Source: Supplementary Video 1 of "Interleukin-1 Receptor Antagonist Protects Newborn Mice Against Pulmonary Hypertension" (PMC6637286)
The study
The authors use a newborn mouse model of lung disease of prematurity with pulmonary hypertension. Pregnant C57BL/6J mice receive LPS at embryonic day 14, and pups are then kept in 65% oxygen (hyperoxia) or room air for 28 days. They examine lung vessels and the heart, and test an anti-inflammatory treatment, IL-1 receptor antagonist.

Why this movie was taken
It is an example from the ex vivo tests of vessel reactivity. A living precision-cut lung slice (150 µm thick) from a 28-day-old hyperoxia mouse, not given the antagonist, is perfused with the peptide endothelin-1 (ET-1), 1–100 nM, with the concentration raised at 10 min intervals. Single-panel, unlabelled grayscale phase-contrast view with no fluorescent marker: airway on the left, artery on the right. Arteries of about 120 µm diameter were selected. Recording was at 0.5 Hz; 1 s of video is 2 min of real time. There is no printed clock or scale bar, and the exact times of the concentration changes are not marked.

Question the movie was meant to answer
How, if at all, does the intrapulmonary artery respond to increasing concentrations of ET-1?

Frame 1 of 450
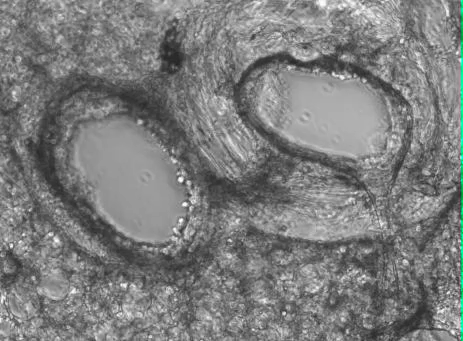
This living lung slice cuts across a bronchovascular bundle, in which a pulmonary artery and its companion airway share a connective-tissue sheath; fibrous strands, probably collagen-rich, run between them. The artery's inner surface is normally lined by endothelium, surrounded by circular smooth muscle that sets its calibre. The airway has an epithelial lining, seen here as a thick granular inner layer, with its own smooth muscle outside.

Endothelin-1, normally released largely by endothelium, acts on smooth-muscle ETA receptors, and on ETB receptors where muscle expresses them. Through Gq it raises calcium and activates myosin, while Rho kinase helps sustain the force. Endothelial ETB receptors oppose this by releasing nitric oxide and prostacyclin. Airway muscle can also respond to endothelin-1, so the airway is a useful comparison. Without blood pressure or flow in the slice, narrowing would mainly report muscle force working against wall and tissue stiffness.

At the start, both tubes are widely open. The artery has a smooth, oval lumen within a continuous dark wall, with no strong constriction evident; its sloping inner surface at one end suggests an oblique cut. Prenatal LPS and hyperoxia may have remodelled this wall, but one frame without a control cannot show that, nor reveal resting tone.

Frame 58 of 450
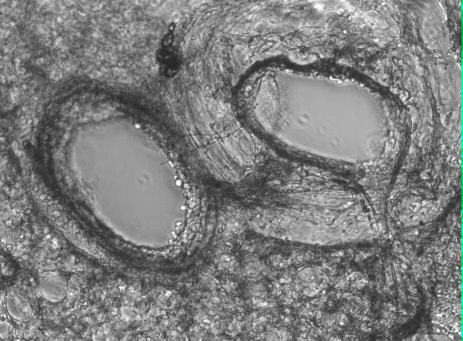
The artery has not constricted over this interval. Its lumen keeps nearly the same width and oval outline, and the dark muscular wall shows no inward movement around the ring. The whole bundle shifts slightly, and fine edges in the artery's sloping inner surface and the connective tissue sharpen. This fits a small change in focus better than muscle shortening. The airway also stays open, so neither tube shows a clear contractile response.

Because the ET-1 steps are not marked, this could be a baseline period, a delay while peptide reaches the muscle, or a concentration too low to shorten it. Receptor signalling may already have begun: calcium and myosin activation are invisible here, and early force could be taken up by the wall and its tethering tissue. Endothelial ETB-driven relaxation might also be opposing it, but there is no visible dilation to support that. This interval therefore gives a stable reference for later narrowing, not evidence that the artery is insensitive.

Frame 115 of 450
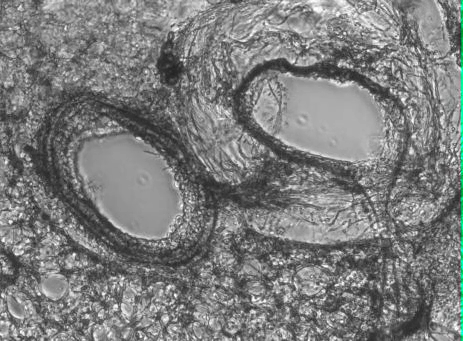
The airway has begun to constrict, while the artery still holds its calibre. The airway lumen shrinks gradually through the interval, mostly along its long axis, as its inner edge moves inward and the granular epithelium is crowded into a thicker-looking layer. The outer wall also draws in at the upper end. Focus is still drifting and sharpens the wall bands, but inward movement around most of the ring fits airway smooth-muscle shortening better than focus alone.

Endothelin-1 has therefore probably reached the tissue, since mouse airway muscle is known to contract to it through ETA and ETB receptors. Fibres between the two tubes look wavier, perhaps because the contracting airway has redistributed tension, although sharper focus contributes.

The artery's lumen and dark muscular wall remain almost unchanged. Its muscle may need a higher concentration, or endothelial relaxation or a stiff wall may be opposing early force; the movie cannot yet separate these.

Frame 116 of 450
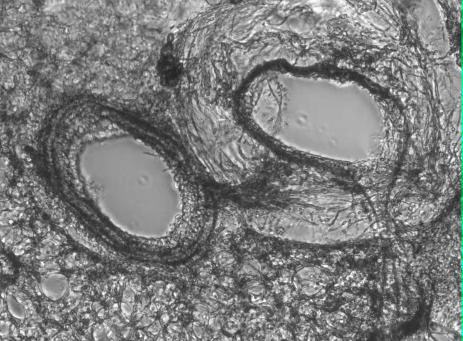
The airway muscle takes another clear step of shortening, much larger than one frame should show at the gradual pace seen so far: the lumen loses about 7% of its area at once. The edge moves inward on nearly every side, most at the upper and outer margins, and the epithelium there is crowded into a thicker layer. The muscle bands and the dense tissue just above that end are pulled inward with it, while the alveoli on the far side and the artery almost stay in place, so neither stage drift nor focus explains it.

ET-1 could speed airway muscle up by recruiting more calcium release and myosin cross-bridges, perhaps in a brief twitch or after a concentration step. But a jump this abrupt could also be a short gap in the recording, so I would not read a shortening speed from it.

The artery keeps its calibre and wall outline. The muscle of the two tubes is therefore still diverging, but a single frame says little about the artery's sensitivity.

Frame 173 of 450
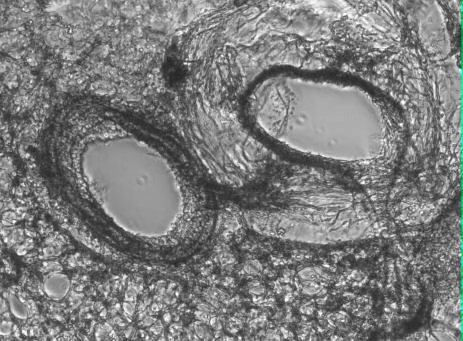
The artery now shows the first sign of constricting, while the airway muscle relaxes and contracts again. The artery holds at first. From about frame 140, its upper margin and the wall facing the airway creep inward while the opposite end hardly moves; the short diameter ends about 4-5% smaller. The upper wall's uneven outline smooths into a thicker-looking dark band.

The airway briefly loosens a little after the abrupt step, narrows slowly to about frame 157, reopens until about 168, gaining roughly a fifth in area, and is tightening once more at the end. Dense tissue above it moves out and in with this swing, while far alveoli hardly move, so this is muscle release and shortening rather than drift. The artery narrows steadily through the swing, which favours its own muscle over a pull from the airway.

Arterial muscle is probably beginning to shorten as ET-1 receptor signalling raises calcium and activates myosin, perhaps at a higher dose. Its later onset fits a higher threshold, slower peptide access or a stiffer wall. The airway's swing probably reflects calcium or membrane potential falling and rising together around the ring.

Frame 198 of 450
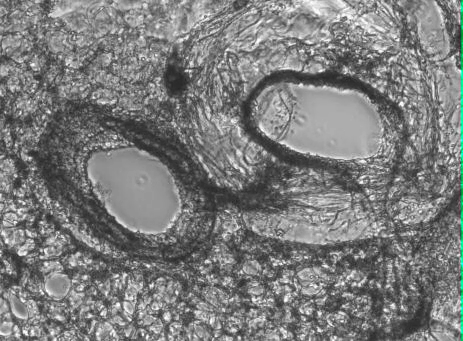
The airway muscle is completing its recovery from the relaxation and carries on to a tighter calibre, while the artery continues its slow constriction. The airway lumen loses almost a fifth of its area, mostly because its upper end moves inward while its lower end rises only slightly. The epithelium there stays crowded, and the lumen becomes rounder.

The artery's upper wall also moves inward, taking about another 4% off the short diameter, and the end facing the airway retreats from the airway; the opposite side barely changes. That retreat favours shortening of the artery's own muscle over a simple pull from the airway. Some of the upper wall's descent could still be traction, because the dense tissue above and between the tubes is drawn the same way while a distant alveolus stays almost still.

More ET-1 reaching the muscle, perhaps after a dose step, probably recruits further calcium and Rho-kinase-dependent force. The artery's lumen remains wide, so its response is still weak, and weaker than the airway's.

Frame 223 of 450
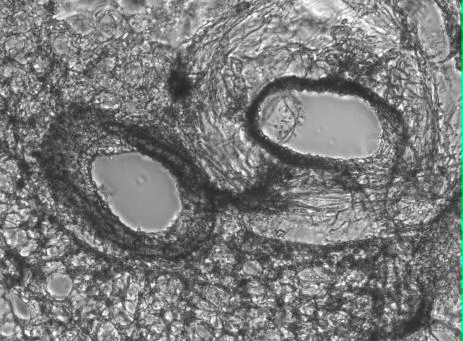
The arterial muscle is now clearly shortening, and over this interval the artery narrows at least as much as the airway. It does so in a step. The artery first reopens very slightly for a few frames, its upper wall and airway-facing end easing outward, then narrows quickly between about frames 203 and 212 and more slowly afterwards. The upper wall and the end facing the airway do most of the moving, while the lower wall and far end barely move. The lumen loses nearly a tenth of its short diameter overall and becomes flatter. The dark band along the upper wall stays thick, as expected when a contracting wall keeps its volume.

The dense tissue above and between the tubes again shifts inward, more than a distant alveolus does, so one or both tubes are pulling on the shared sheath. The uneven closure may reflect stiffer tethering on the lower side or the oblique cut.

The sudden speed suggests a new wave of ET-1 receptor activation, perhaps a dose step, recruiting calcium-driven and Rho-kinase-sustained force. The airway narrows by a similar fraction, mainly at its upper end and without the artery's sharp step. The gap between the two tubes has stopped widening.

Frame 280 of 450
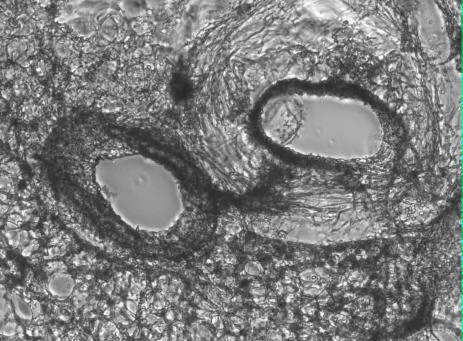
The artery's muscle shortens a little more and then mainly holds its tone, as though its force has come near balance with the resistance of the wall and its tethers. The upper wall moves inward until about frame 240, bringing the short diameter to about four-fifths of its starting size. It then wavers by only 1-2%, easing slightly and dipping again by the end, for a net loss of about another twentieth. The lumen's length changes little and the lumen stays clearly narrowed, so tone is sustained.

The airway holds nearly steady at first, tightens after about frame 255, mostly at its upper end, where inner edge and outer wall draw inward together, and loosens slightly from about 270. The shared motion of both wall layers points to muscle shortening rather than epithelial swelling. Dense tissue above the two tubes is still drawn inward, so the bundle remains under traction.

ET-1 bound to its receptors probably keeps myosin active, with Rho kinase limiting its dephosphorylation. The slowing could mean a steady dose, receptor desensitization or rising elastic load; the movie cannot separate these.

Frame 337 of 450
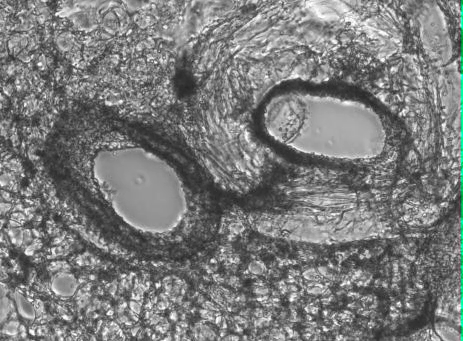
Both muscles relax briefly and then contract harder: the artery reaches its tightest calibre so far, and the airway goes through a full relaxation and contraction and then relaxes again. From about frame 281 to 288 both lumens widen together. The artery then takes a second strong step, losing about a tenth of its short diameter by about 305, with the upper wall and the end facing the airway moving in; its short diameter is now about a quarter below the start. It holds there with little change.

The airway narrows with it to a new minimum near 311, stays small until about 325, then reopens widely, mostly along its long axis, and ends wider than it began. The tissue above follows its swings while far alveoli barely move.

The shared onset suggests a common trigger, perhaps an ET-1 dose or flow change, though traction through the sheath could couple them. But the artery stays tight while the airway later reopens, so arterial tone has its own control. The airway's release probably follows a fall in muscle calcium; in mouse lung slices, weak muscarinic stimulation also makes airways twitch rather than hold tone (PMC1459146).

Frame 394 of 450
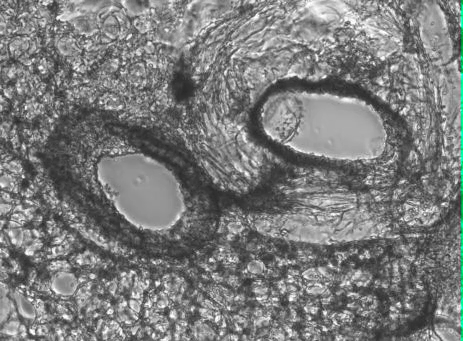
The airway muscle is cycling between shortening and release, while the artery keeps most of its constriction but loosens noticeably. The airway lumen is wide early on, narrows quickly after about frame 346, is smallest near 362, reopens to at least its earlier size near 384, then narrows again by the end. Its upper wall and the dense tissue above follow each swing, but alveoli on the far side stay nearly still, so this is contraction rather than drift.

Repeated cycles make a dose or flow change a less likely cause of each swing. They favour a rhythm within the muscle, probably calcium release or membrane depolarization synchronized around the ring; relaxation may lag as calcium is cleared and myosin dephosphorylated.

The artery does not cycle with comparable amplitude. Its upper wall and airway-facing end move outward, mostly in one step between about frames 345 and 354 and then slowly, so its short diameter regains about 8%. The step coincides with the airway's contraction, so the airway may have tugged the wall open. But the artery does not narrow again when the airway reopens, which favours partial relaxation of arterial muscle, perhaps from receptor desensitization or endothelial dilators.

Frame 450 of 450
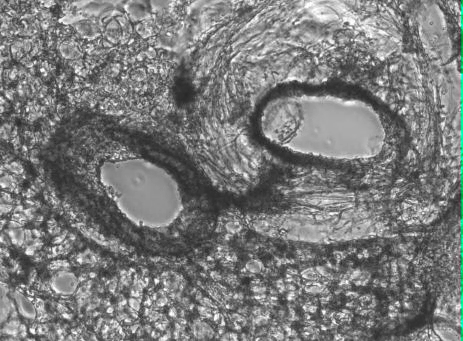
The airway muscle settles into steady tone, and the artery first loosens a little more and then constricts again. The airway finishes its contraction by about frame 403, loosens only slightly near 420 and closes again to finish at about its smallest calibre. The dense tissue above the two tubes moves inward, partly returns and moves inward again. The large swings have therefore stopped, which suggests that calcium release has become more continuous or that calcium sensitization now holds the force; neither is visible here.

The artery's short diameter grows until about frame 412, then falls by about 7%, mostly through its upper wall, while distant alveoli hardly shift. It ends slightly tighter than at the start of this interval, but remains a little wider than at its tightest near frame 305. The late narrowing is probably renewed muscle shortening, perhaps with more ET-1, since the airway changes only slightly and offers little extra traction.

Overall, the artery responds late, partially and with slow wavering, and it ends widely open. Without matched control or antagonist-treated slices, this movie cannot show whether hyperoxia or IL-1 signalling altered its sensitivity.

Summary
Smooth muscle encircles both tubes. ET-1 receptors on it normally raise calcium and activate myosin, while wall stiffness and tethers resist shortening. Neither tube responded by frame 58. The airway began narrowing soon afterwards, with an abrupt, partly reversed step at 116 that could be a twitch or a recording gap. The artery began narrowing near frame 140 and did so in two clear steps: about 203 to 223, and 288 to 305, each after a brief slight reopening. It was tightest near 305, loosened from about 345 to 412, then constricted again, ending a little wider than its minimum. The airway reopened and contracted repeatedly, with peaks near 168, 288, 343 and 384, then settled at about two-fifths of its starting lumen area.

Real times are uncertain. At 30 frames per second, 450 frames would span 30 min, which would fit three 10 min steps and would place arterial onset near 9-10 min and its two steps near 13.5-15 and 19-20 min. If each frame is one 0.5 Hz recording, these times halve.

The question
The artery constricts late and partially during ET-1 perfusion. Its short diameter is about 6% below baseline at frame 173, 10% at 198, 18% at 223 and 26% at 305; it is 17% below at 412 and 23% at 450. Its lumen area falls by nearly two-fifths at the tightest point and by about a third at the end, and it stays open. Frames 1 to 116 show almost no response.

The movie answers partly. Without marked doses, it gives no threshold or concentration-response curve. The two steps may mark dose changes, but that is a guess. Airway traction may contribute, and no vehicle control excludes spontaneous tone. One slice cannot show whether disease or IL-1 signalling altered sensitivity.

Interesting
First, the airway muscle shortens and releases repeatedly. The last three peaks are about 40-55 frames apart, or roughly 1.5-4 min on either timescale, and the swings stop by about frame 403. In mouse lung slices, ET-1 is reported to act on arterial muscle through calcium oscillations and calcium sensitization (PMC10228656), and weak muscarinic stimulation makes airways twitch (PMC1459146). I am confident of the cycles, but not their cause. Calcium imaging with IP3-receptor or L-type channel blockers, at constant dose, would test this.

Second, the airway responds earlier and more strongly than its artery. Receptor balance, peptide access, endothelial dilators or wall stiffness could explain it. The difference is clear here, but its generality is unknown. ETA and ETB blockers, nitric oxide synthase inhibition and a depolarizing stimulus, in hyperoxia and control slices, could separate these.

Third, the tubes move together only sometimes. Both loosen near 288 and then tighten, but the artery ignores the airway's reopening near 168 and 384, and loosens as the airway contracts after 346. The shared sheath follows the airway's swings, and arterial narrowing is lopsided, with the upper wall and the airway-facing end moving in. A common stimulus, mechanical coupling and independent arterial tone may all contribute; the oblique cut complicates this. Displacement mapping while selectively contracting the airway, or cutting the sheath, would separate them.

